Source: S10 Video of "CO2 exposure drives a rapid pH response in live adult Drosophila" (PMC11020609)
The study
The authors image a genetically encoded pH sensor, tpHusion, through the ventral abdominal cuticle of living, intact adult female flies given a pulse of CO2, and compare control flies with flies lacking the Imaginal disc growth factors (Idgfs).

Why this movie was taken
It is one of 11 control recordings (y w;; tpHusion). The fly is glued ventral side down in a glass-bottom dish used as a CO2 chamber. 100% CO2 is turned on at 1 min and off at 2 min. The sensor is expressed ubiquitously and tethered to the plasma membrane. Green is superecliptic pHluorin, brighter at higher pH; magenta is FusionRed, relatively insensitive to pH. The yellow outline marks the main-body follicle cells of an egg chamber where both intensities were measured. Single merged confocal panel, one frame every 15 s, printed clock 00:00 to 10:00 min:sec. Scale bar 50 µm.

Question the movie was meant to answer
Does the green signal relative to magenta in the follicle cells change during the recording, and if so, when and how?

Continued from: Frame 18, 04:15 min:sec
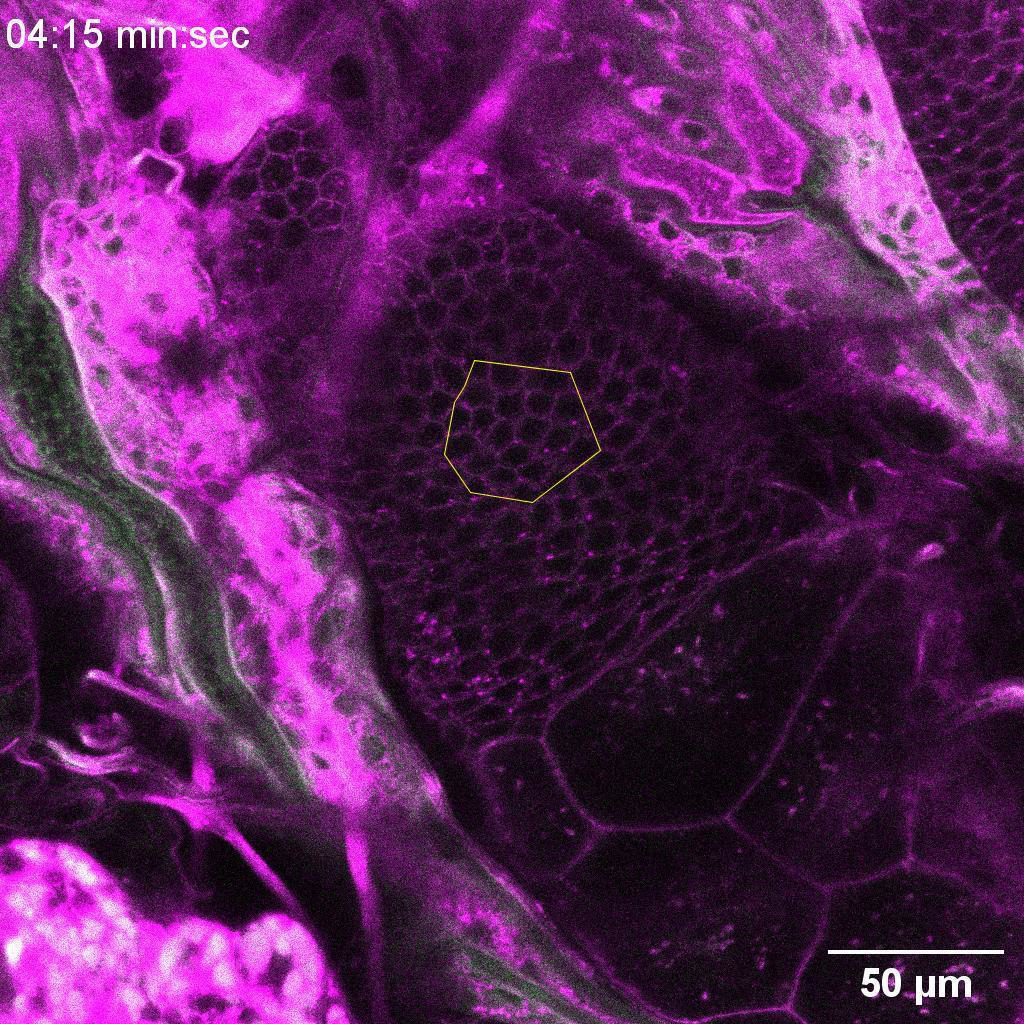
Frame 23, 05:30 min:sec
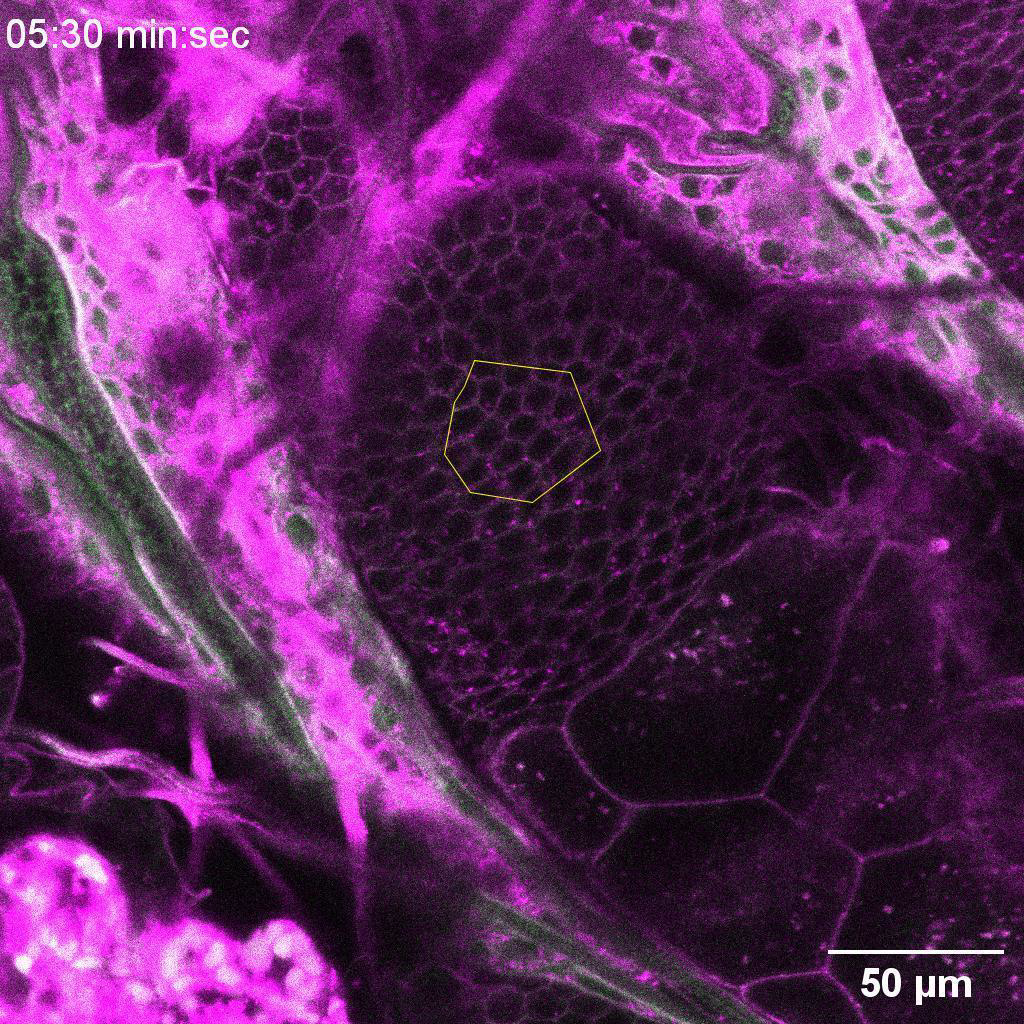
The follicle cells are well into recovery. Their pHluorin-to-FusionRed ratio has risen in every frame since 04:15 and has regained about three-fifths of its loss, so the slightly paler borders seen by eye are part of a real, continuous climb. The rise holds across the whole series while the sheet shifts and sharpens, which a change of focus alone would not produce. Nurse-cell membranes follow, with about half of the loss regained.

The flanking tissues, with pHluorin stronger along their edges and extending inward, have regained about 70% and are now slowing. All three tissues therefore fit continued CO2 washout consuming protons, probably assisted by acid export, with the ovary only a little behind. Some round inclusions in the probable fat body again show green-channel signal without FusionRed. Similar inclusions showed it before the gas and lost it while the tissue was acid, so it may be pH-sensitive pHluorin light from nearby membranes rather than simple autofluorescence, although focus could contribute.

The buckled band straightens by 04:30 and largely stays straight, with only small tissue shifts afterward. The bending at 04:15 was therefore a brief episode, perhaps an isolated contraction, and sustained muscle activity has not yet clearly returned.

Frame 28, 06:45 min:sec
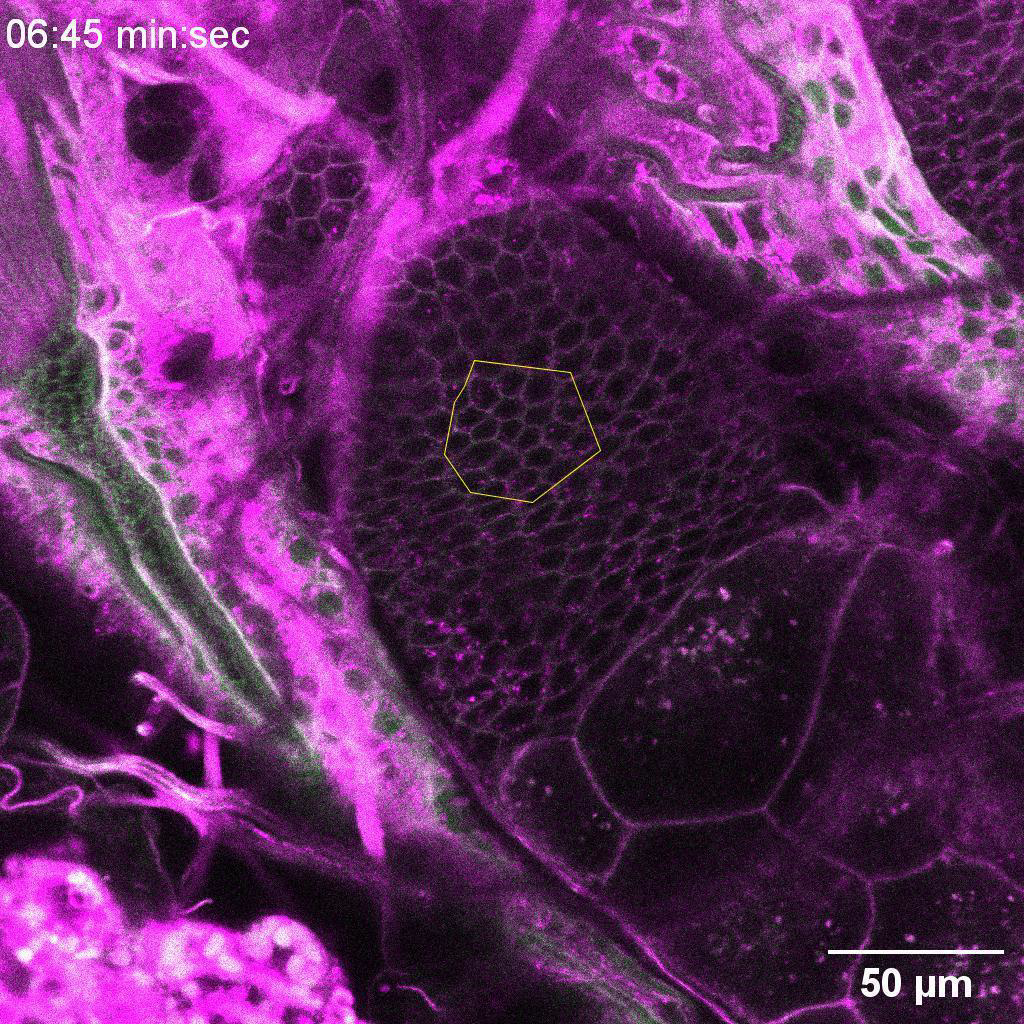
The follicle cells are approaching their starting pH. Their borders have become plainly paler inside and outside the outline, and by 06:45 the pHluorin-to-FusionRed ratio has regained nearly nine-tenths of its loss. The climb continues smoothly from 05:30, without a new onset, and persists as the tissue moves, so sharper focus alone is unlikely to explain it. CO2 is probably leaving the ovary and drawing hydration backward, consuming protons, while membrane transporters may export remaining acid. Recovery is much slower than the fall, which took about a minute.

Nurse-cell membranes remain more FusionRed-dominated, with about three-fifths regained, so the germline may lag, although its sparse, faint membranes make that comparison weak. Many follicle-cell puncta still carry less pHluorin relative to FusionRed than the borders do, consistent with compartments that stay acidic. Flanking tissues change little, so the follicle cells have now caught up with and passed them.

After small shifts, the band kinks and the probable fat body deforms abruptly between 06:30 and 06:45. This second episode supports returning muscle activity.

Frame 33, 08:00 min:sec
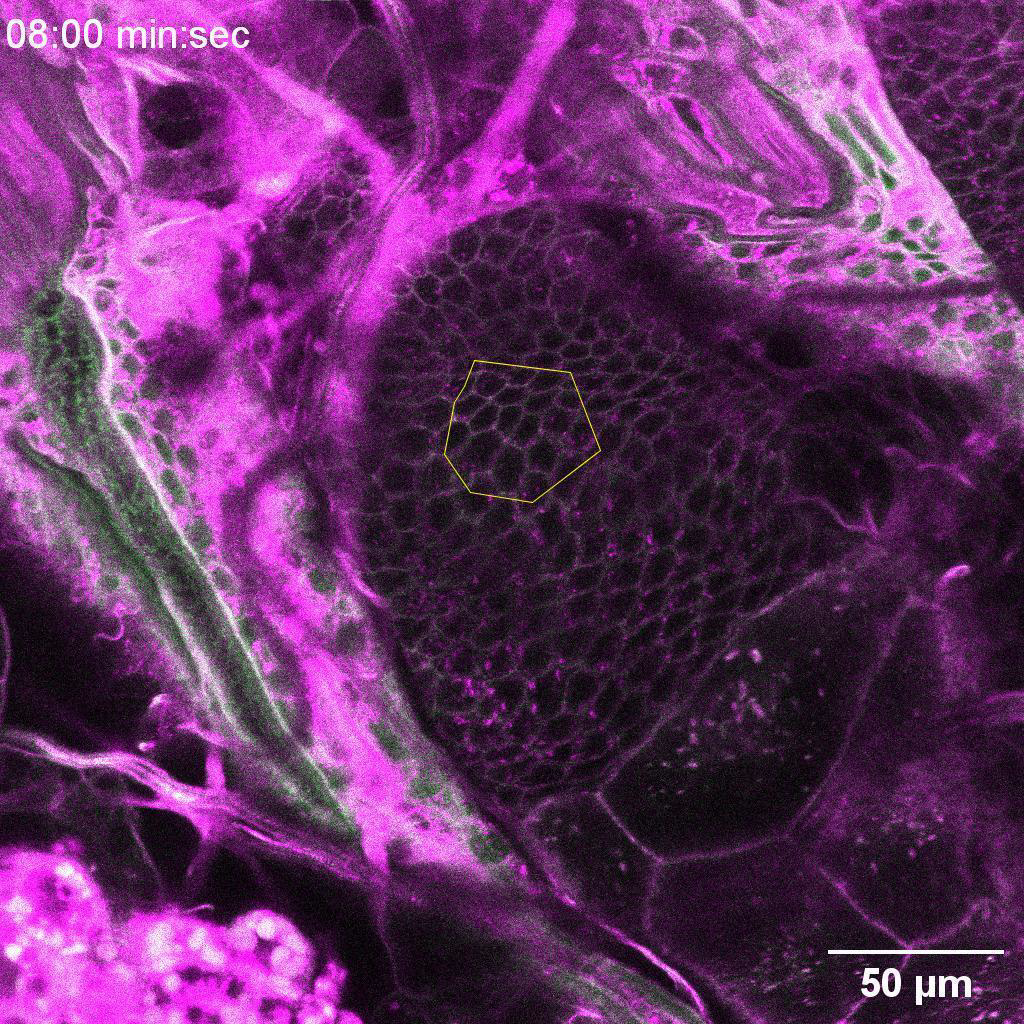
The follicle cells have returned to about their starting pH. Their pHluorin-to-FusionRed ratio enters the pre-CO2 range by about 07:15 to 07:30, more than five minutes after shutoff, and stays there at 08:00 as tissue movement brings different cells under the outline. Most borders inside the outline again carry pHluorin alongside FusionRed. The gain since 06:45 is small and gradual, as expected for the tail of CO2 washout: as the remaining CO2 leaves, hydration runs backward and consumes protons, probably with acid export contributing. The ratio is uncalibrated, so it shows return to baseline but not the pH value. Many FusionRed-dominated puncta remain, as expected for standing acidic compartments.

Nurse-cell membranes are paler too and have regained about three-quarters of their loss, so the germline is probably recovering more slowly. Flanking tissues creep up slightly but remain below their own starting balance.

The fly is now moving repeatedly. After a quiet interval to 07:00, the band beside the chamber buckles at 07:15, then tissues and nurse-cell boundaries shift again through 08:00. This is stronger evidence for sustained muscle activity than the earlier isolated episodes, and abdominal pumping may be speeding CO2 clearance.

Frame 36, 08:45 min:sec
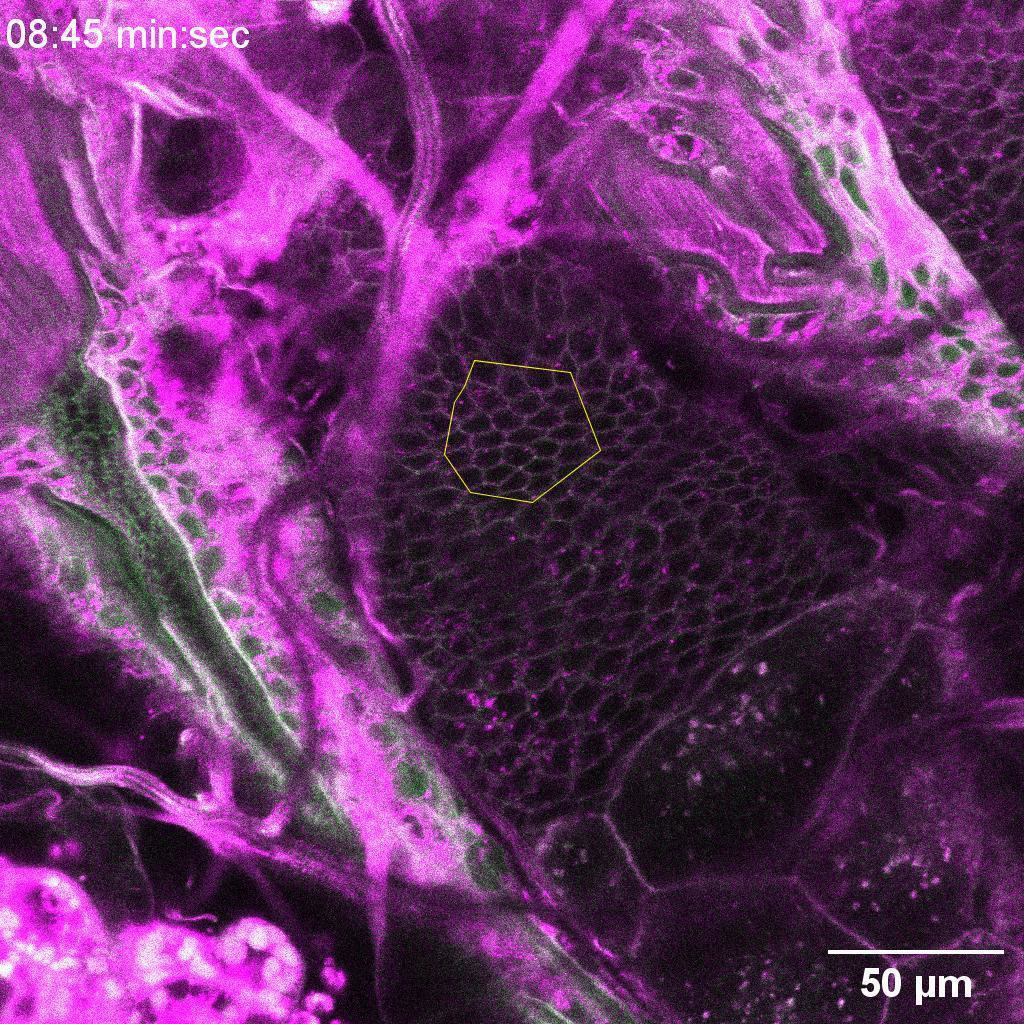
The follicle cells hold the pH they have regained, with the pHluorin-to-FusionRed ratio hovering around its pre-CO2 level and showing no sustained gain. Their borders keep pHluorin alongside FusionRed throughout, even as movement carries different cells under the outline. Most of the excess CO2 has probably left, with buffering and acid export now balancing what remains. Nurse-cell membranes vary from frame to frame but are mostly nearer their starting balance than at 08:00, so germline recovery is probably continuing.

Muscle activity is now sustained. The band beside the chamber kinks at 08:15 and largely straightens by 08:30, while the egg chamber and flanking tissues keep shifting. Outlined follicle cells look elongated at 08:30, then flattened across the other axis at 08:45; so quick a reversal points to tissue motion during scanning or passive squeezing, not active cell-shape change. The jerky movement resembles that before the gas, suggesting that neuromuscular block has largely lifted.

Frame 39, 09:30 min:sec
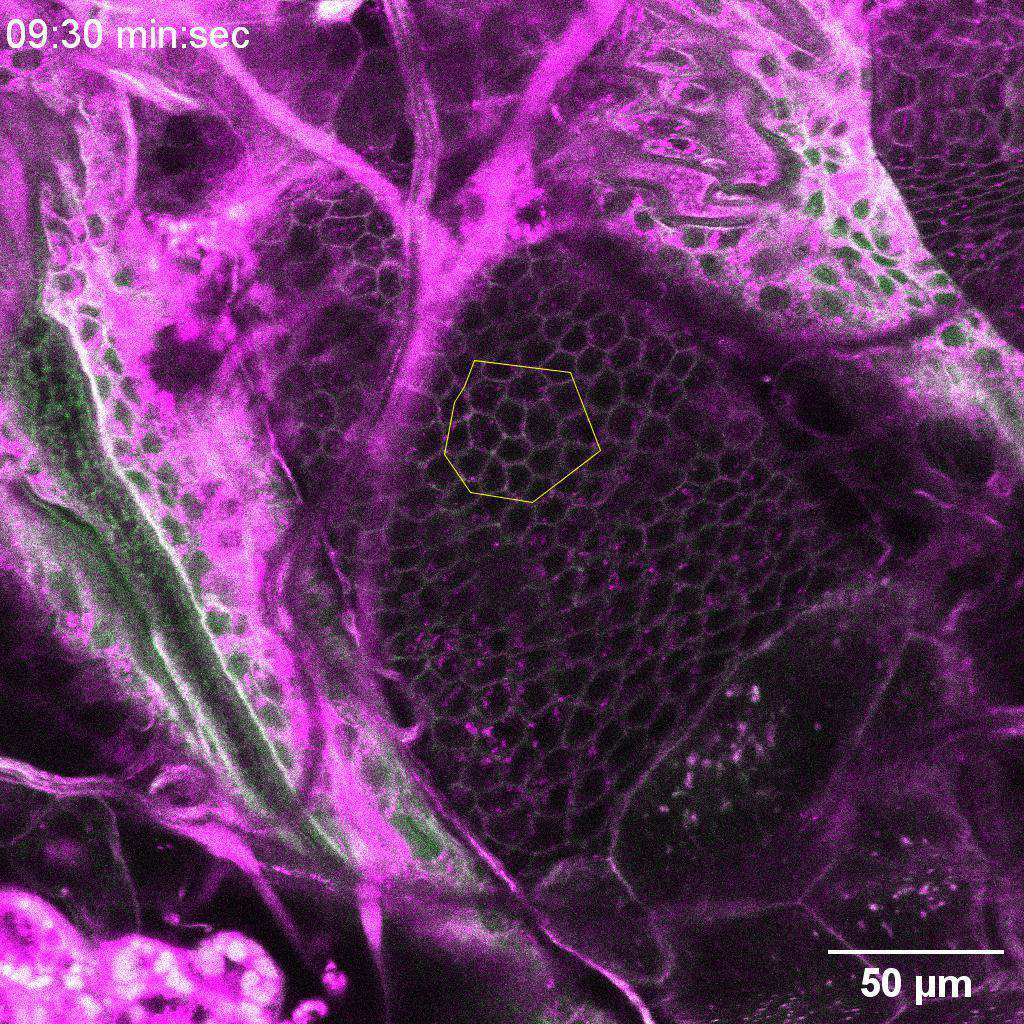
The follicle cells are holding their recovered pH. Borders inside and outside the outline keep pHluorin alongside FusionRed from 09:00 to 09:30. Their ratio edges a few percent above its mean before CO2, but pHluorin brightness has only reached its starting level; the excess comes from FusionRed staying slightly dimmer, perhaps through bleaching or depth, so it is not good evidence of alkalinisation. Recovery to about the starting balance seven and a half minutes after shutoff suggests that most excess CO2 has gone and acid production and export are again near balance. The intact polygonal mosaic shows no sign that the acid load disrupted the epithelium. Nurse-cell membranes now reach about their starting balance and flanking tissues come close to theirs, so the slower tissues are finishing too.

The fly keeps moving. The outlined follicle cells, flattened at 08:45, are rounder polygons by 09:00, confirming that flattening as passive or scan-related. Tissue beside the chamber is drawn out at 09:15 and folded again by 09:30, while the neighbouring chamber's follicle cells look squashed in only part of their sheet, as expected if tissue moves mid-scan.

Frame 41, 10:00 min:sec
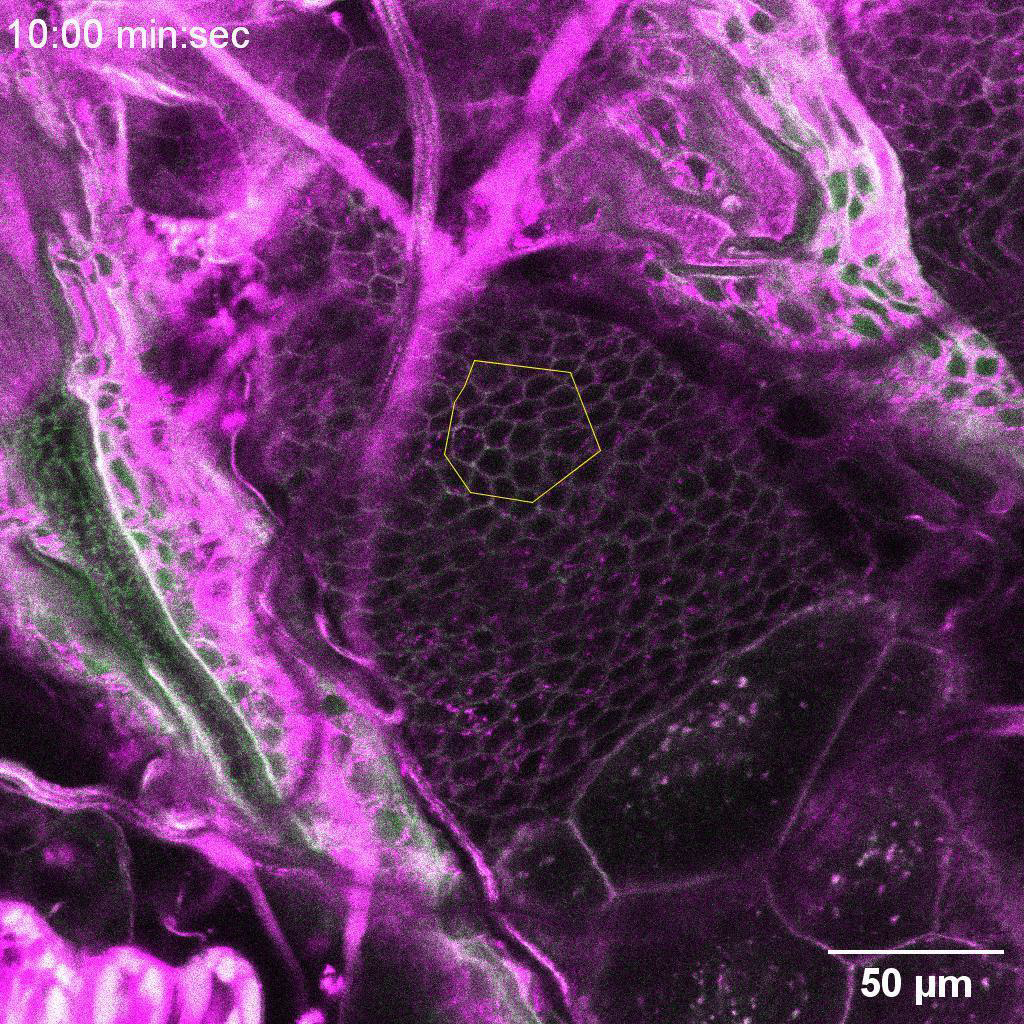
The follicle cells end the recording at about their starting pHluorin brightness, with the ratio steady and slightly above its baseline mean because FusionRed stays a little dimmer. Their borders show no further gain at 09:45 or 10:00, so CO2 clearance, buffering and acid export are probably near balance again. Nurse-cell membranes, crisper now, also stay near their starting balance, strengthening the case for germline recovery.

The fly remains active. At 09:45 the follicle cells beside the nurse cells are squashed into thin rows and the adjoining nurse cell is flattened; by 10:00 both have largely regained their form. Reversal within 15 s again fits muscle-driven squeezing or motion during scanning, not remodelling.

Across this control recording, follicle-cell pH falls within about 15–30 s of CO2 onset, is lowest around 02:00, turns upward by about 02:30 and climbs gradually, with half of the loss regained near 04:45 and the starting balance reached at about 07:15 to 07:30. The absolute pH needs calibration, and this movie alone cannot show what Idgfs contribute.

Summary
The follicle cells hold a resting pH set by acid production, buffering and export. CO2 probably overwhelms that balance by entering through the tracheae, crossing membranes and hydrating to bicarbonate and protons. Up to 01:00, pHluorin and FusionRed mark the outlined follicle-cell borders together. pHluorin weakens there at 01:15, is nearly lost by 01:30 and is lowest around 02:00, while FusionRed still traces the mosaic. Nurse-cell membranes and flanking tissues shift similarly, perhaps from 01:00. The fly has largely stilled by 02:45, fitting CO2 paralysis.

Recovery begins within tens of seconds of shutoff. From about 02:30, pHluorin climbs gradually in the follicle cells and flanking tissues, as expected if CO2 leaves, hydration reverses and transporters help export acid. A brief local movement at 04:15 hints at returning muscle activity, after pH has started to rise. The follicle cells regain about half of their loss near 04:45 and reach their starting balance at about 07:15 to 07:30, when movement becomes frequent. The epithelium remains an intact sheet at 10:00.

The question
Yes. In the follicle cells, pHluorin falls relative to FusionRed, then recovers. The displayed ratio drops from about 0.59 before CO2 to 0.46 at 01:15, 0.31 at 01:30 and a minimum of 0.24 at 02:00, a loss of about 60%. It then rises steadily to 0.28 at 02:45, 0.39 at 04:15, 0.46 at 05:30 and 0.55 at 06:45, and settles at about 0.58 to 0.63 after 07:30. Compare 00:00, 02:00, 04:15 and 10:00. The early rise is hard to see because the borders are so dim, which makes recovery look later by eye than it is. Another control recording of the study (S1 Video) also turns upward by about 02:30.

The movie answers direction and timing clearly. The size is approximate: these are display intensities, pHluorin nears the display floor, tissue moves beneath the fixed outline, and FusionRed dims by about a fifth around the minimum. The small final excess over baseline reflects dimmer FusionRed rather than brighter pHluorin. Absolute pH needs calibration, and Idgf effects cannot be judged here.

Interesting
First, tissues recover at different rates. Flanking tissues, including probable fat body, regain half of their loss at about 04:05 to 04:20, follicle cells near 04:45 and nurse-cell membranes after about 05:00. Yet follicle cells reach baseline first, while flanking tissues slow. The early gap is well under a minute, so CO2 probably leaves all of them together and differences in buffering or acid export may shape the rest. Confidence is moderate, because moving, partly saturated tissue was compared. Calibrated ratios, with carbonic anhydrase or bicarbonate transporters knocked down, would help.

Second, nurse-cell puncta start with a balance like that of their membranes, lose pHluorin under CO2 and largely regain it. The sensor is tethered to the cytosolic side of the plasma membrane (PMC7021318), so these puncta may report cytosolic pH from vesicle surfaces. Follicle-cell puncta start with a lower ratio but also fall and partly rise, so they may mix cytosol-facing sensor with sensor inside lysosomes. Confidence is low to moderate; Rab and lysosome markers plus bafilomycin could test this.

Third, round fat-body inclusions show green-channel signal without FusionRed before CO2, lose it from 01:15 to about 04:00, and regain it afterward. Reversible loss argues against simple autofluorescence and suggests pH-sensitive or scattered pHluorin light, although focus changes could contribute. Confidence is low; sensor-free flies and lipid and nuclear stains would distinguish these.

